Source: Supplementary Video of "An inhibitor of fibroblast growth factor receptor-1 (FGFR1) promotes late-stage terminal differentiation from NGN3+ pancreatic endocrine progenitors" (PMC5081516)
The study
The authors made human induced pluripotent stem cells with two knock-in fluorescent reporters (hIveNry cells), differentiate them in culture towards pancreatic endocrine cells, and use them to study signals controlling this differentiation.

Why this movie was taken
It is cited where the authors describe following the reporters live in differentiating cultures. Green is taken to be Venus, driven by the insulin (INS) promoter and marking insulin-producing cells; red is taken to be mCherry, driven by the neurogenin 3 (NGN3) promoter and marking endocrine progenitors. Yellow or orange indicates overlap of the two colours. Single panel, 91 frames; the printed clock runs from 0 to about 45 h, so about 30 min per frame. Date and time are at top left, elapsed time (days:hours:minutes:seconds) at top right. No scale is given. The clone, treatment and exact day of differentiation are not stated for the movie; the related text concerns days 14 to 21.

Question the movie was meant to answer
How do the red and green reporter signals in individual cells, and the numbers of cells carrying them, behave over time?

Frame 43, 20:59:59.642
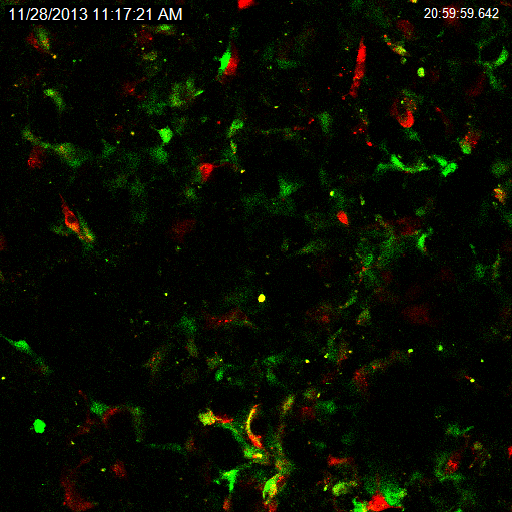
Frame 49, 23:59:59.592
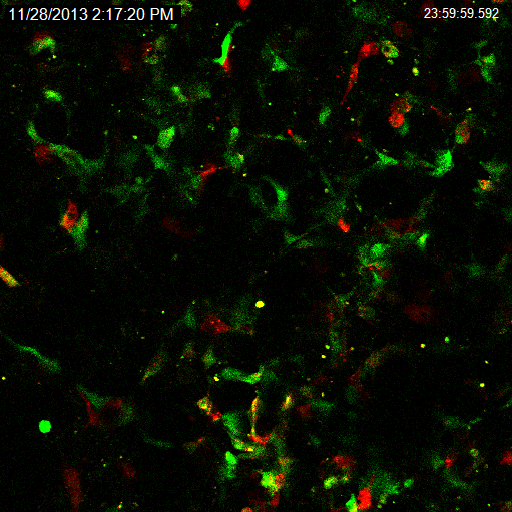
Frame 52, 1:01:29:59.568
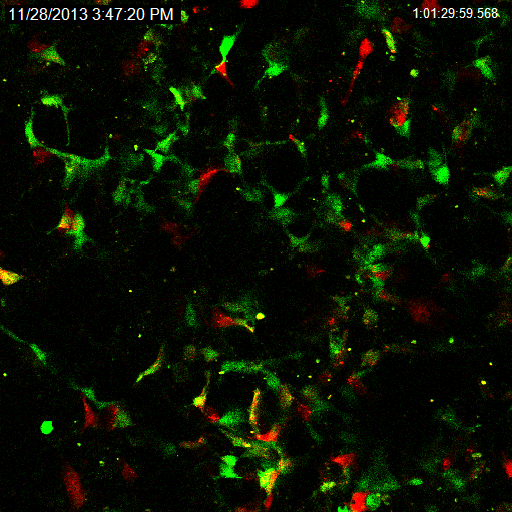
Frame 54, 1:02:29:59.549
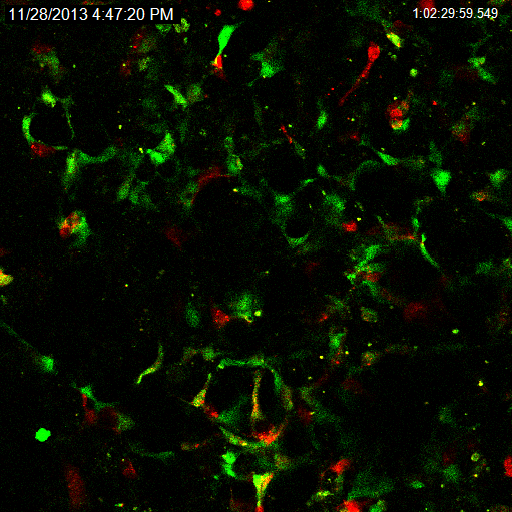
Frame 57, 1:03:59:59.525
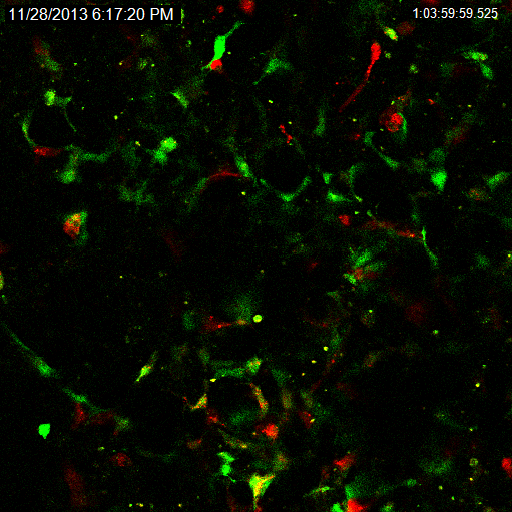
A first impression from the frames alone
Cells from two directions converge on an mCherry core and build a small mixed cluster. Seen: early in the movie this area holds little besides the round Venus body and dim mCherry and Venus cells. A Venus cell from the left edge draws out into a long process toward the group. A small two-reporter cell crawls down from the opposite side at about 25 to 32 h and touches a Venus cell there. By the end, several branched Venus cells sit around the mCherry signal. Inference: this could be early islet-like aggregation, with progenitors or their substrate acting as an attraction point. The notes report the separate movements but not their shared destination. Chance motility and cells entering the plane are alternatives.

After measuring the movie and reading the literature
Cells gather around a mixed pair; cause undecided
In one corner of the culture most tracked neighbours end nearer a mixed pair of insulin-reporter and progenitor-reporter cells that was already there at the start, but one of the two cells said to converge leaves again, and the one movie has too few cells to tell attraction from chance.

Two limits come first. One plane in one movie cannot show depth or cause, and the test for directed movement has low power with seven tracks.

The events are mostly there. From the first frames an mCherry cell lies against a Venus cell, with a dim Venus or yellow cell beside them, so the mixed core was not built during the movie. The field dims after the first frame and slowly recovers, which makes the area look emptier early on.

A Venus cell from the left draws out a process and comes in from 85 to 13 pixels. The two-reporter cell comes down from the upper right, touches a Venus cell at about frames 62 to 68, then detaches and ends 65 pixels away. Another Venus cell appears within a single frame. By the end there is a string of cells, not a ball.

Counting again against my own reading, five of six named neighbours end nearer to a fixed core point and four of six nearer to the moving core. Six of seven Venus tracks go inward, a local p of 0.0016 and the highest value on the grid. But the site was chosen because it looked convergent; allowing for the best-looking site anywhere, p is 0.17. Five of seven mCherry tracks go outward. That corrected test would catch moderate attraction here only 11 to 49 percent of the time, and a second score could not have caught even perfect convergence, so I discard it. Chance is therefore a preference, not a finding.

What the data do speak against is progenitors as a general attraction point: 689 Venus steps show no bias toward the nearest mCherry cell (p = 0.77), though steps within a track are not independent. The Venus partner in the core is as good a target as the mCherry cell.

One side event, seen once: a round Venus body, nearly still for 36 hours, is touched by an mCherry cell, shifted, overlaps with red and loses its compact form. Clearance, spreading or defocus all fit.

All seven figures were opened; none shows migration, and the passages read use the movie only for cell numbers. The supplementary information was unavailable. The nearest known work is protrusion-led coalescence in zebrafish; aggregation of dissociated human endocrine cells is also known. Nothing new is established. Chance motility around an existing pair: about 50%; local coalescence: about 30%.

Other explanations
(1) Local, process-led coalescence of Venus cells (early aggregation): about 30%. For: the inward counts and local p above; the long process precedes the left cell; known in zebrafish. Against: one visitor leaves, right Venus moves out, no compaction by f91, corrected p=0.17. Even if true, the Venus partner is as good a target as mCherry.
(2) mCherry progenitors as a general attractant: under 5%. Against: 689 steps with no bias. For: only this site.
(3) Plane entry or recovering brightness as main cause: about 10%. For: one cell appears in one frame and the field dims then recovers. Against: the left cell is followed throughout.
(4) Unlabelled scaffold guiding cells along shared lines: about 5%, untestable without brightfield.
Round body (n=1): gripped or engulfed dead cell, live cell that spreads, or defocus; undecided.

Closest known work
Nearest: PMC5818004 (passages opened), zebrafish endocrine cells in vivo extend fine protrusions to neighbours, are tethered and move closer, coalescing into islets; PI3K-dependent. Same: process first, body follows. Differs: animal, 3D, perturbed, compact clusters.
PMC7546031 (passages opened): zebrafish islet cells make protrusive contacts, linear arrays and small clusters; duct-associated.
PMC10482429 (passages opened): mouse explants, Ngn3-lineage cells migrate and aggregate, integrin b1-dependent.
PMC10112931 (passages opened): mouse MIP-GFP beta cells cluster and migrate to ganglia in culture.
PMC5059670 (passages opened): dissociated human ES-derived endocrine cells aggregate autonomously; no migration tracking in the passages read.
PMC5712531 (abstract only): non-professional phagocytes clear dying cells; bears only on the round body.
Left as new: nothing established; at most a single human flat-culture example.

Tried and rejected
Discarded: the z-score field-wise test (no power at 7 tracks) and its L=20 row (nan). The 4 h segment result (+5.8 px, n=16, above all 905 grid points) uses repeated measures of few tracks. With a 25-70 px annulus only 3 tracks remain (+3.1 px, p=0.24), too few to use. Venus tracks before f42: +4.1 px, n=3, too few to serve as a control. Drift as cause rejected: about 6-7 px over f42-91 against about 70 px for the left cell. Plane entry for all arrivals rejected. General mCherry attraction rejected. Engulfment not claimed. Searches for a human reporter-culture match found none in the openings read.

